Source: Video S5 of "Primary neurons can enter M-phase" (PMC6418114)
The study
The authors use cultured hippocampal neurons from embryonic day 17 CD-1 mice, grown for 15 days in vitro before transfection. They express t1EK2 (truncated Cyclin E fused to Cdk2) to drive cell cycle re-entry, interfere with checkpoint signalling, and test how the neurons respond.

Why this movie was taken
It is one of the time-lapse recordings following single live neurons. The neuron expresses t1EK2, p53DN (dominant negative that blocks p53), RFP (red, cell morphology) and H2B-EGFP (green, chromatin; yellow where it overlaps red). Monastrol (Eg5 inhibitor, 100 µM) was added on the day of transfection; one day later it was washed out and caffeine (3 mM, inhibits G2 checkpoint signalling) was added. Main panel: merged red and green, 20x objective. Insert, lower right: enlarged H2B-EGFP signal. One image every 45 min, played at 1 per second; clock in minutes, starting at 00. No scale bar seen. The main panel is black in the last frame while the insert is still shown, possibly an editing effect.

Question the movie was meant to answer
What happens over time to the chromatin and the shape of this neuron after the treatment?

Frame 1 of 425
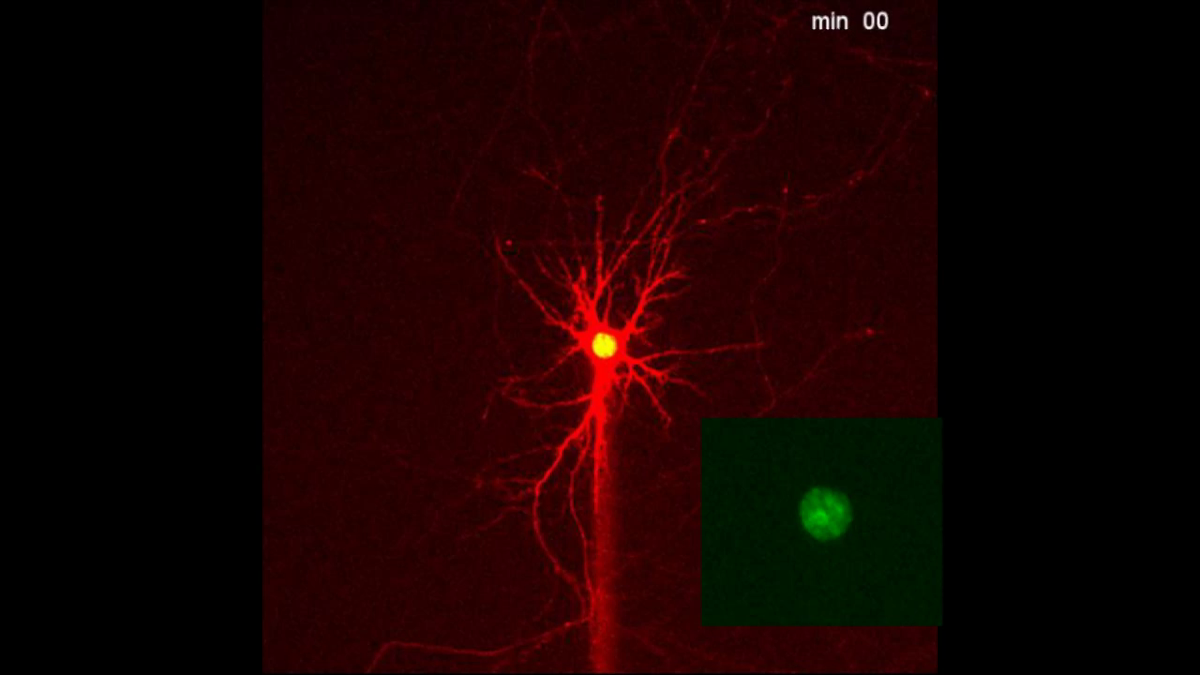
This is a mature hippocampal neuron, a cell that has normally left the cell cycle for good and keeps its chromatin in interphase while its microtubules support dendrites and an axon. The experiment pushes against that state. Cyclin E fused to Cdk2 should drive the neuron through G1/S into DNA replication, and p53DN should blunt the arrest or death that p53 would otherwise impose. From other cells, caffeine is known to inhibit ATM/ATR signalling, which holds Cdk1 inactive in G2, so it may let the neuron enter mitosis. Monastrol blocks spindle bipolarity through Eg5, and its washout should make that motor available again. The question is whether such a cell can condense and separate its chromosomes, and what happens to its arbor and survival.

At minute 00 the neuron is in interphase and looks healthy. H2B-EGFP fills one round, smooth-edged nucleus with uneven texture and a few brighter patches, probably the clustered heterochromatin typical of mouse nuclei, with no separate condensed chromosomes. RFP fills a compact soma and continuous, branched dendrites, plus long thin processes that may include the axon; the broad straight band below the soma is probably partly detector smear. H2B alone cannot tell us whether DNA has already replicated.

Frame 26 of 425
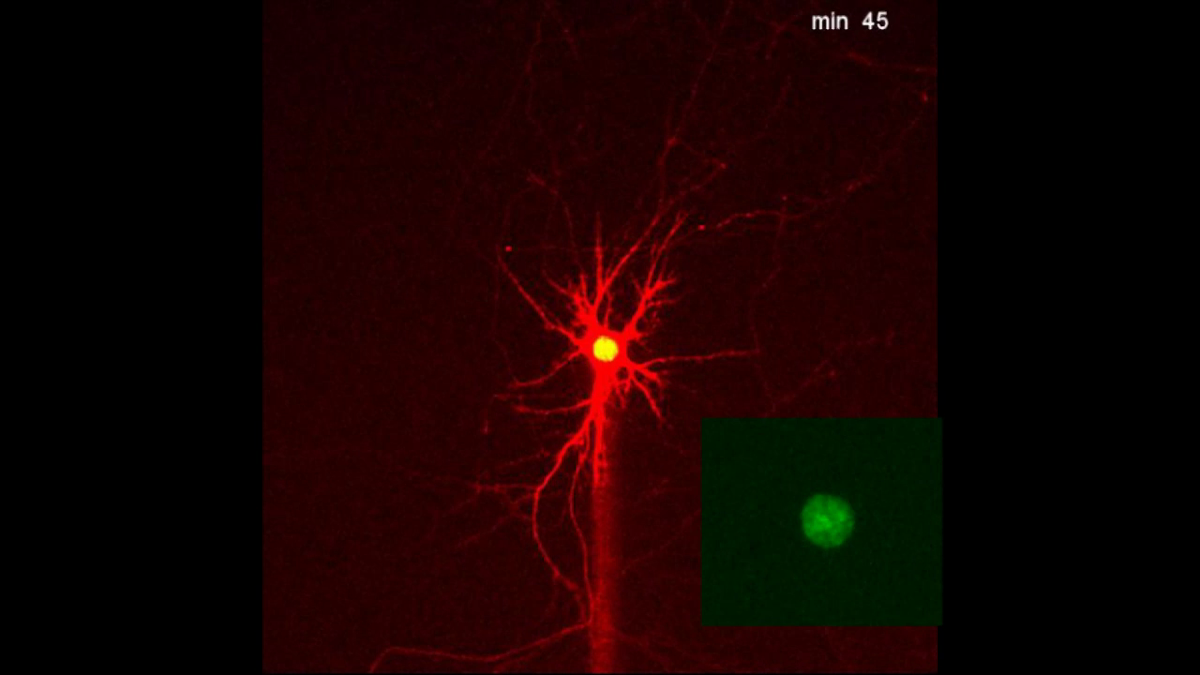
The neuron is still in interphase 45 minutes on. H2B-EGFP still fills one round, smooth-edged nucleus of about the same size, and its bright patches have only rearranged slightly, without the separate threads or compact mass expected of condensed chromosomes. If caffeine is releasing Cdk1 from checkpoint inhibition, as it does in other cells, that has not yet produced visible mitotic entry. The neuron may still be replicating DNA or waiting in G2, but H2B cannot distinguish these.

The soma and main dendrites keep their shape, so the cytoskeleton supporting them is probably largely intact. The distal dendrites above the soma are already drawing in: several tips end closer to the cell body, and the RFP area of these outer branches falls by roughly 40%. The nuclear edge and the long side dendrite stay nearly as sharp as before, so a focus shift alone is an unlikely cause, although it could dim the thinnest processes. Dendrites can retract within this time. One interval cannot show a trend, and no beading or fragmentation of the main arbor suggests that the cell is dying.

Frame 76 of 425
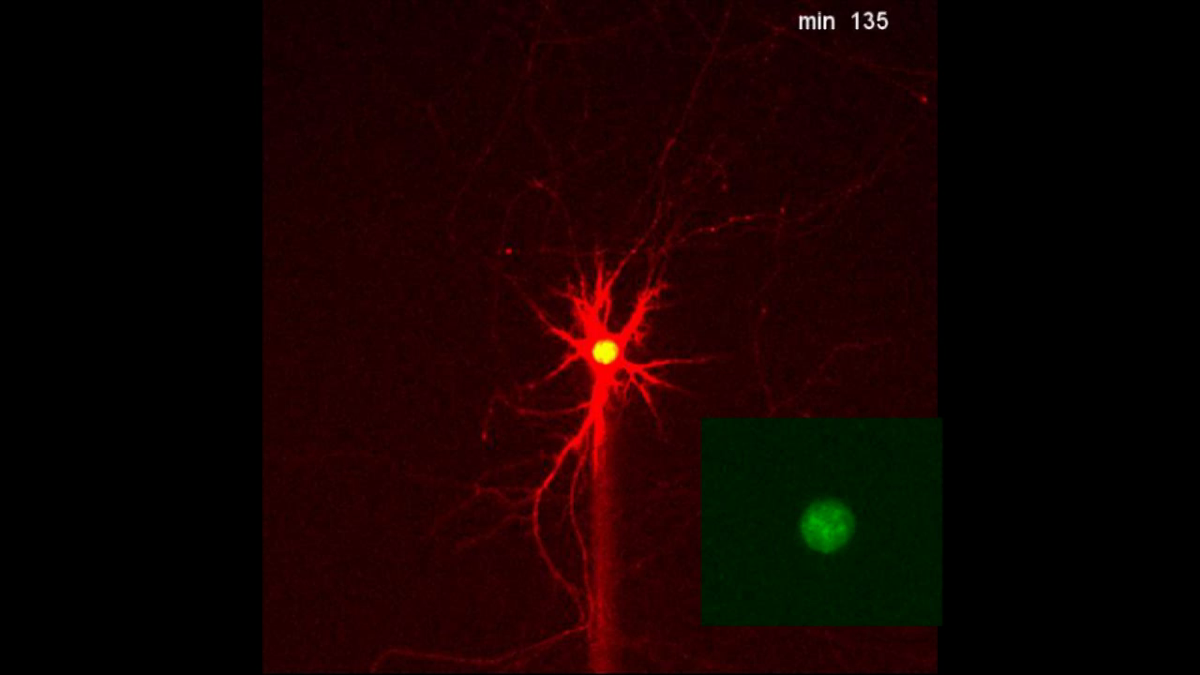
The neuron is still in interphase at minute 135, and its dendrites keep drawing in. H2B-EGFP still fills one round, smooth-edged nucleus of nearly the same size, with finely mottled chromatin and no condensed chromosomes, so release from the G2 checkpoint, if under way, has not yet produced visible prophase.

The long side dendrite loses about a quarter of its reach, mostly by minute 90 and slightly more by 135. Branches above the soma also end closer to the cell body, continuing the earlier retraction. Their bases look thicker, but the nuclear edge has softened a little too, so mild defocus is the simpler reason and the thickening is not good evidence of cytoplasm flowing back. Focus cannot explain all of the shortening, because many faint distant processes remain visible.

Loss of microtubule support at the tips or actomyosin contraction could cause this, possibly through rising Cdk activity or stress from the treatment; the frames cannot separate these. The long looping processes persist and no main branch fragments, so the neuron shows no clear sign of dying.

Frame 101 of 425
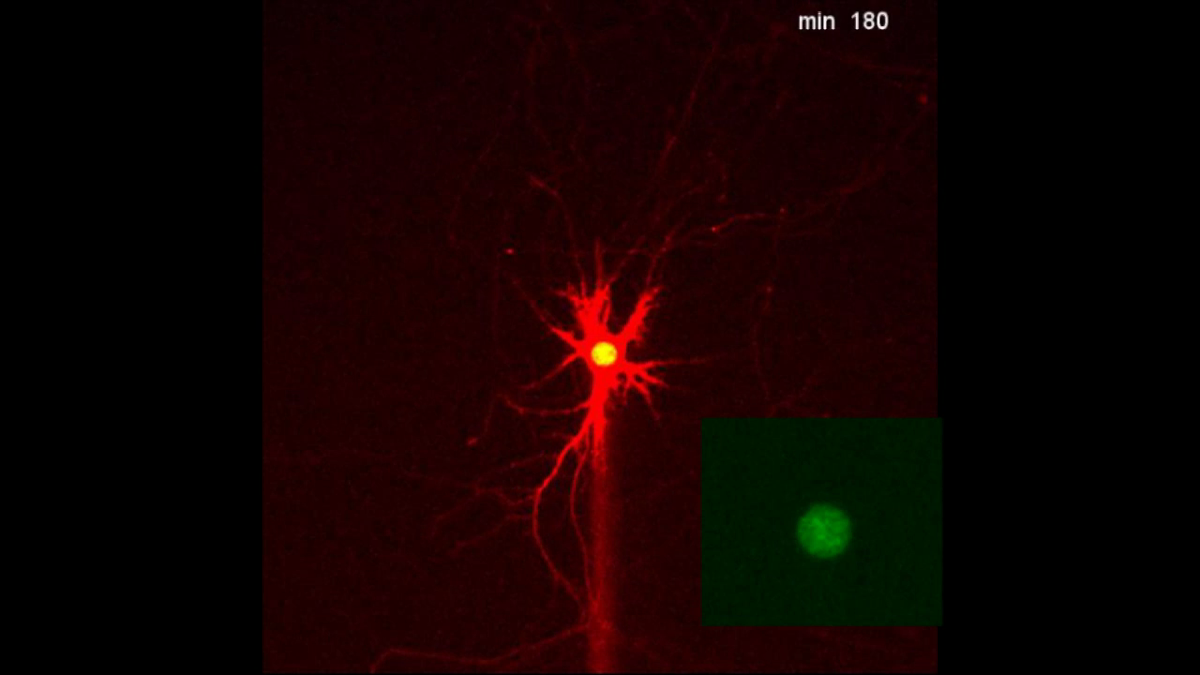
The neuron remains in interphase at minute 180 while its proximal dendrites keep drawing in. H2B-EGFP still fills a round, smooth-edged nucleus of about the same size. Its mottling looks finer and slightly dimmer, which softer focus can explain, and there are none of the threads of prophase, so three hours of caffeine in the recording have not produced visible mitotic entry.

The dendrites on the side opposite the long lower branches now end in shorter, stubbier tips, and those above the soma look blunter with thick bases. The shortening continues a steady trend and is probably real, as microtubules at the tips lose support or actomyosin pulls. The bluntness and thick bases are weaker evidence, because the nuclear edge and many fine distant processes blur at the same time.

The response is uneven: the main lower branches hold their course, and a small bulb ending a thin side process moves outward by about half a nuclear diameter while the field stays still. This is probably a motile tip still extending, so not every neurite is retracting. Nothing fragments, and the neuron appears to be remodelling rather than dying.

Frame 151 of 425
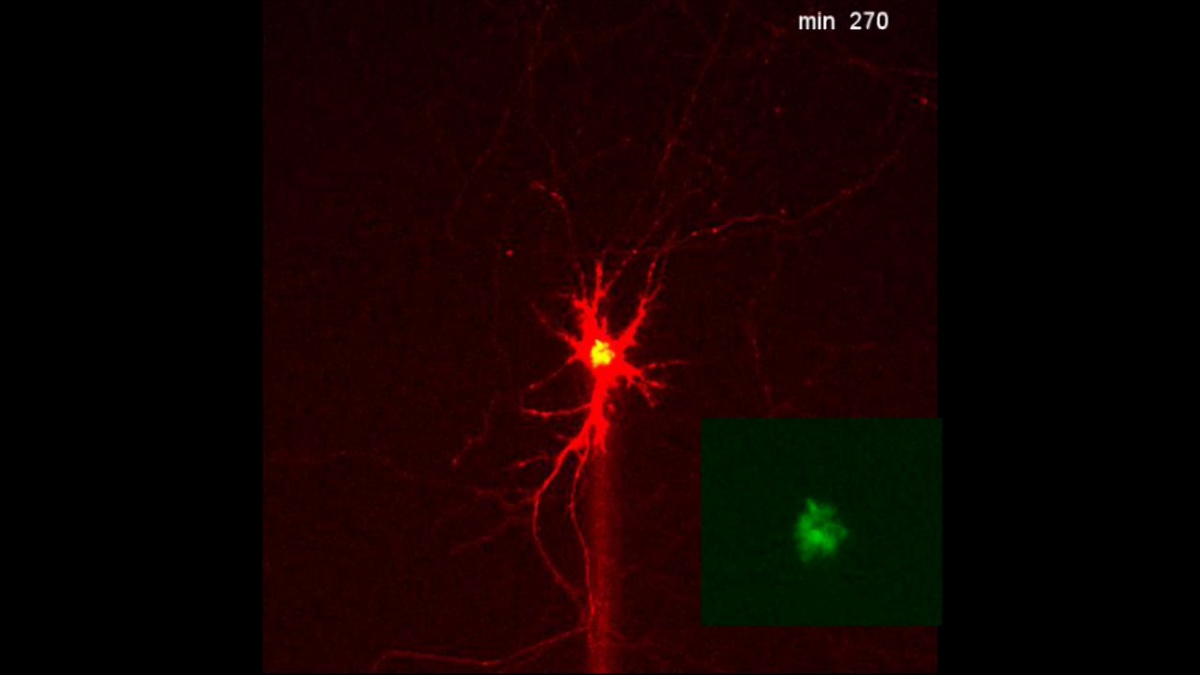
The neuron has entered mitosis. At minute 225, H2B-EGFP still fills a round, mottled nucleus, but by 270 it forms a ragged cluster with short arms jutting out and gaps between them. These look like condensed chromosomes no longer held within a smooth nuclear outline, so the nuclear envelope has probably broken down and the cell is in prometaphase. The switch took no more than one 45-minute interval, as expected if Cdk1 activates abruptly once caffeine relieves checkpoint inhibition, though this movie has no control for caffeine. Apoptotic chromatin would more likely collapse into smooth, dense balls. The chromosomes form neither a plate nor two groups, and H2B cannot show whether a spindle exists or replication is complete.

The neuron keeps its soma size and main dendrites instead of rounding up, although several dendrites look thinner and slightly beaded, perhaps from cytoskeletal reorganisation or stress; sharper focus also makes their bases look slimmer. The side dendrite stays short now that focus has returned, which confirms real retraction before mitosis. Meanwhile the thin side process carries its terminal bulb about one nuclear diameter farther out since minute 180, so at least one neurite tip still extends as the chromosomes condense.

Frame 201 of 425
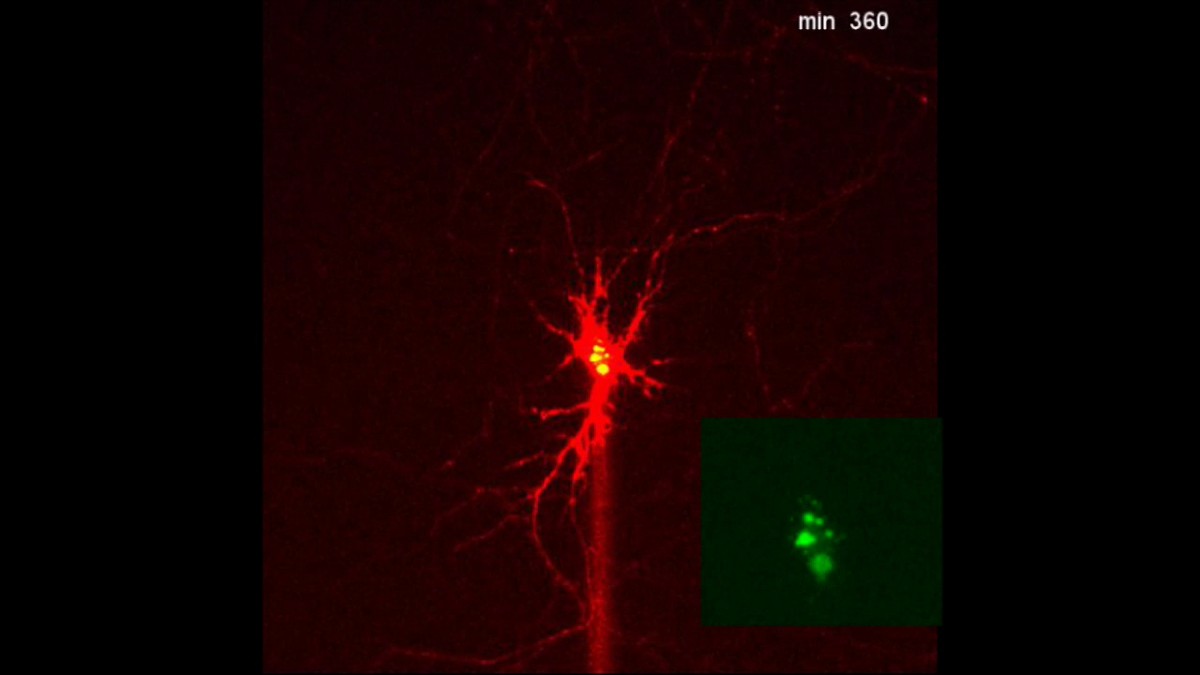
The neuron's mitosis is failing, and its chromatin is probably now breaking up as the cell begins to die. At minute 315, H2B-EGFP marks a longer, irregular mass with arms and small pieces straying from it, so the chromosomes are still condensed but neither aligned on a plate nor split into two equal groups. By 360 they have become several separate clumps of very unequal size with tiny dots around them. Most are small and far brighter than the earlier mass, as in apoptotic fragmentation during mitosis, which may proceed without p53. The lowest clump differs: it is the broadest, round and clearly paler, so its chromatin is packed less tightly. It could be a micronucleus formed around scattered chromosomes, or chromatin whose collapse lags behind the rest, and this image cannot separate these. A brief, faulty anaphase could also have fallen between images.

The soma has not yet swollen or rounded and still holds RFP, so its membrane is probably intact. The dendrites look more beaded, and one lower branch has thinned beyond its swollen base, which suggests that their cytoskeleton is now failing too.

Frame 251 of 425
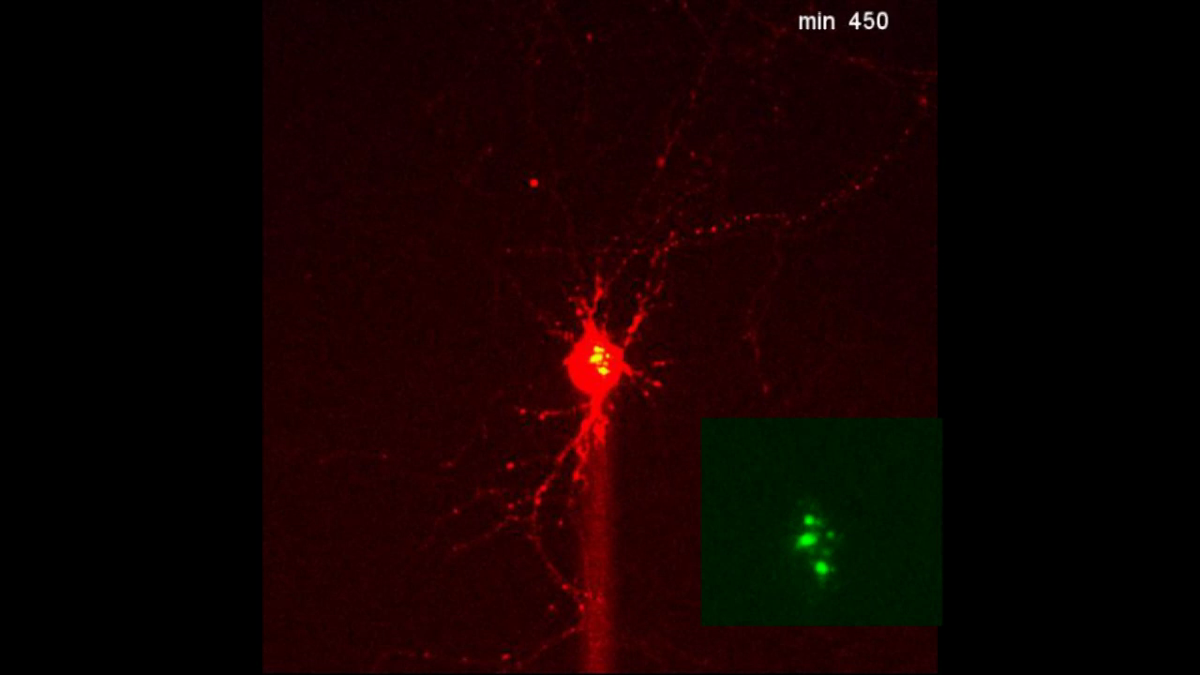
The neuron is now dying, and the damage has spread from its chromatin to the whole arbor. By minute 405 the soma has swollen into a rounder body, about 1.5 times its projected area at 360, and nearby dendrites have thinned and beaded. By 450 it is almost spherical, many dendrites are reduced to rows of separate-looking beads, and the long looping process, still mostly continuous at 405, has beaded too. Beading at this pace fits microtubule collapse with local swelling, probably driven by caspases or calcium-activated calpains, which the frames cannot separate. Swelling is not the shrinkage of classical apoptosis, so loss of volume control may contribute, although rounding and returning dendritic cytoplasm could also enlarge the soma.

H2B-EGFP stays in a few dense, unequal clumps, and between 405 and 450 the pale lowest one becomes smaller and brighter. A re-forming micronucleus should decondense, so this late compaction favours dying chromatin. A faint diffuse signal also grows around the clumps, perhaps histone leaving the chromatin, though blur or RFP bleed-through could add to it. Mitotic rounding is an unlikely explanation for the soma because it comes after the chromatin broke up and alongside neurite collapse. The soma still holds RFP, so its membrane has probably not ruptured, and p53DN has not prevented this death.

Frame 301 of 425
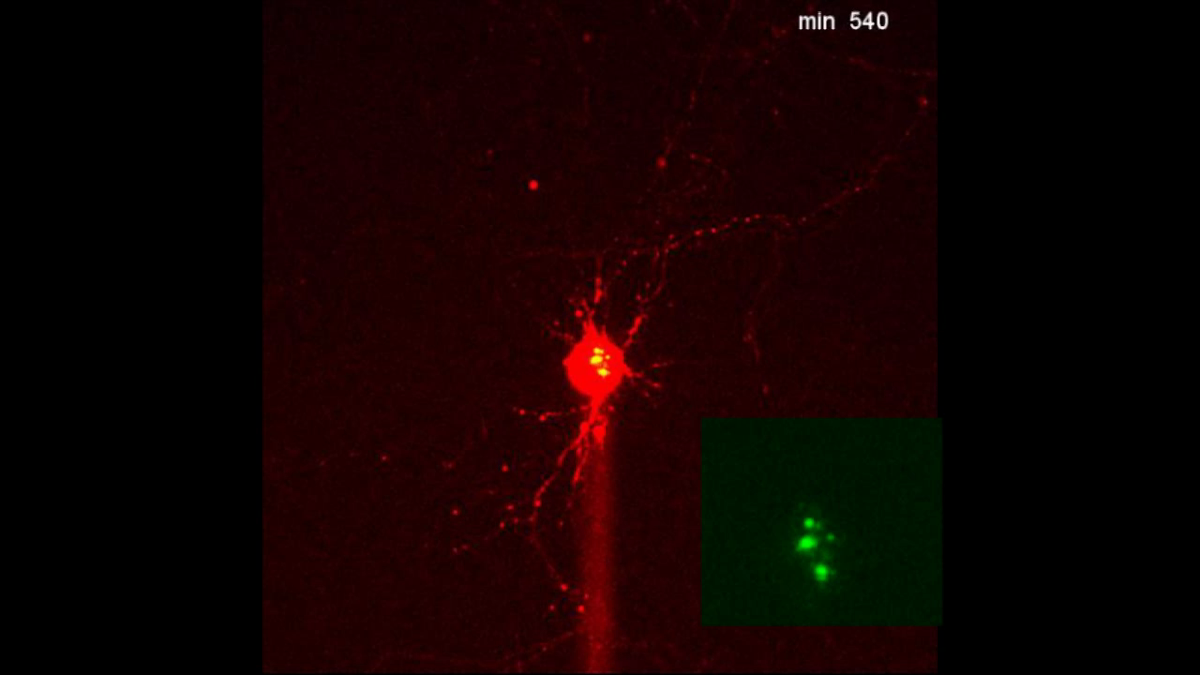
The neuron's death has slowed in the cell body, while its arbor continues to come apart. From minute 450 to 540, the H2B-EGFP clumps keep nearly the same number, unequal sizes and positions. Chromatin this dense and still, three hours after it broke into clumps, fits compaction in a dying cell that has largely run its course. It is weaker evidence against micronuclei than the earlier compaction was, because chromatin stays compact for hours after segregation in other neurons of this study released from monastrol into caffeine. A faint diffuse H2B-EGFP signal around the clumps rises slightly, so a little histone may be leaving them.

The soma stays round and filled with RFP, and it enlarges slightly rather than shrinking, so its membrane probably still holds, and it has not split into apoptotic bodies. The lower dendrites lose some of the faint material linking their beads, mostly by 495, leaving isolated remnants farther out. These branches are probably severing or emptying as their cytoskeleton is degraded. The looping process dims in its outer part but keeps its beads, and slight defocus could explain the dimming, so it is not evidence of recovery.

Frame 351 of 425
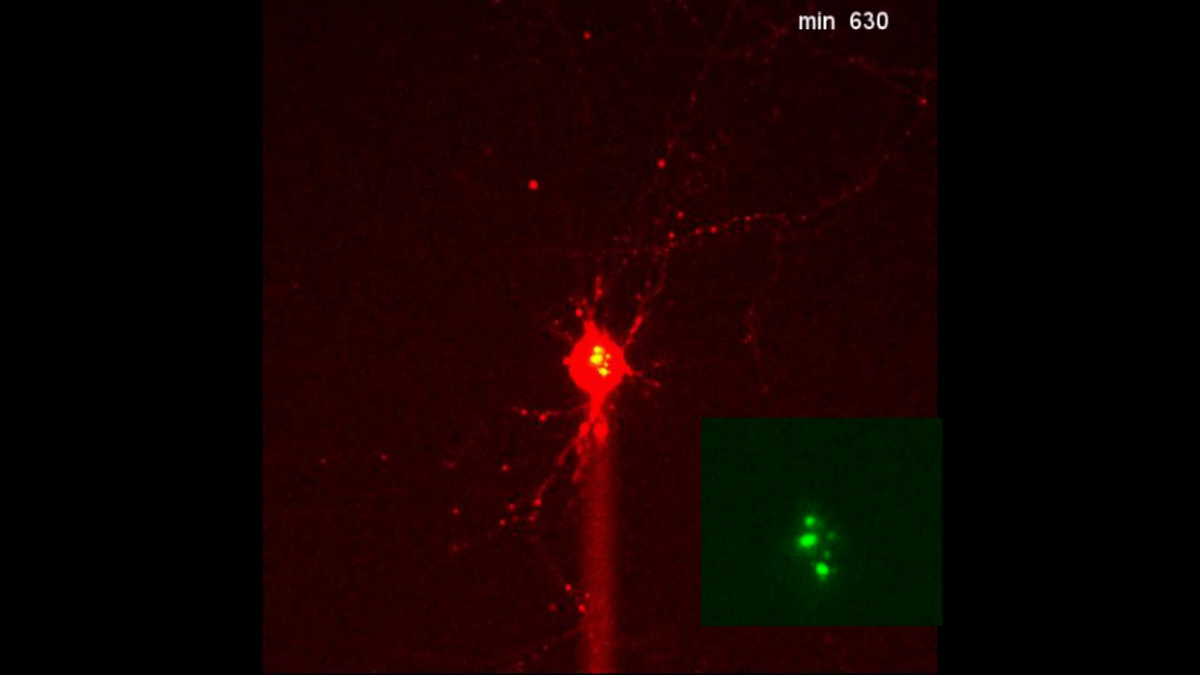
The dead or dying neuron changes little from minute 540 to 630, and its chromatin has essentially stopped changing. The H2B-EGFP clumps keep their unequal sizes and arrangement. A small piece between the larger ones shows more clearly at 630, but a slight focus change could reveal it, so it is not evidence of renewed fragmentation. Four and a half hours after the chromatin broke up, nothing is decondensing toward interphase.

The soma keeps its swollen, round form: its projected area stays within about 5% across the three images, so it is neither shrinking nor bursting, and it has not split into bodies. RFP remains in it, so its membrane probably still holds, although the signal is saturated and a partial loss would not show. By 585 the lower dendrites have lost only a little of the material between their beads. At 630 their links and the start of the looping process look fainter, but the edges of the arbor soften in the same image, so defocus is the likelier cause. Slow severing may continue; this interval does not show it clearly.

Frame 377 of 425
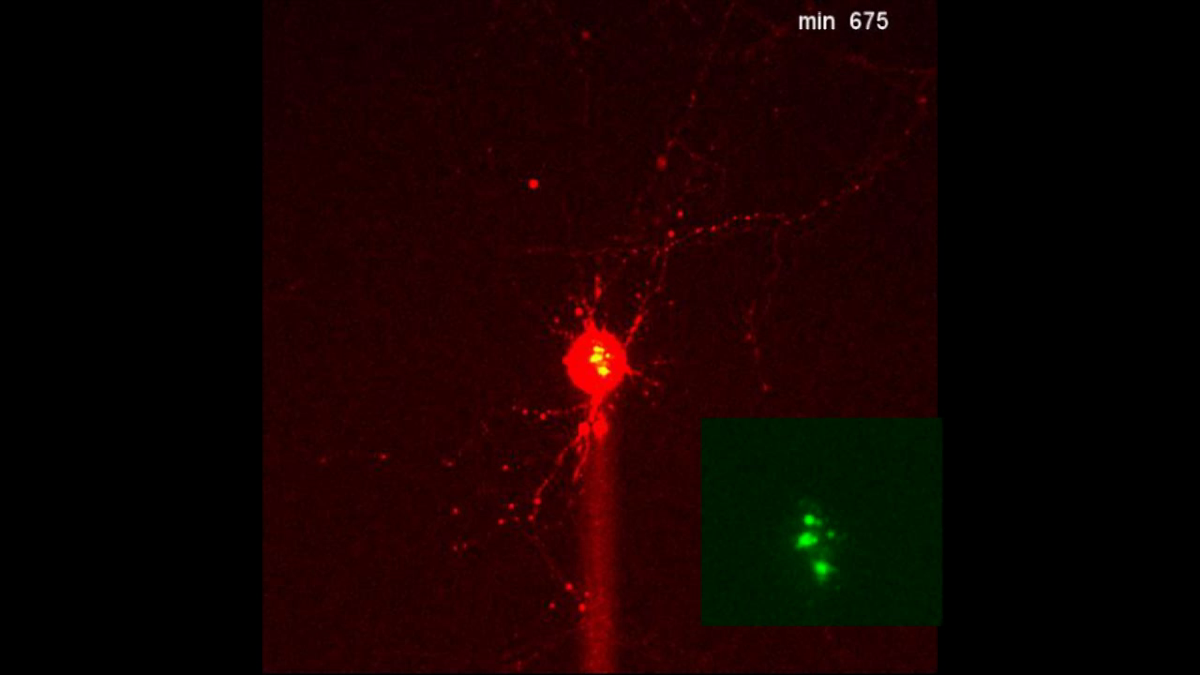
The neuron remains in its late death state, with no recovery and little new damage over these 45 minutes. H2B-EGFP stays in the same few dense, unequal clumps, with nothing decondensing toward an interphase nucleus. In this sharper image the clumps look more angular, with small projections and tiny dots still around them, so each may be a packed cluster of condensed chromosomes or fragments. Smooth rounding is therefore not reliable evidence for apoptosis here; persistence of the clumps alongside the collapsed arbor still supports death.

The soma is round and full of RFP, and its projected area is about a tenth larger than at 630. It may be swelling slowly, although brightness and focus could add to this, and it is certainly not shrinking. Its membrane probably still holds. Thin links between beads reappear in the lower dendrites and looping process as the image sharpens, which fits a focus change rather than regrowth. Some branches that seemed severed are therefore still joined by thin strands, although short dendrites around the soma remain broken into beads.

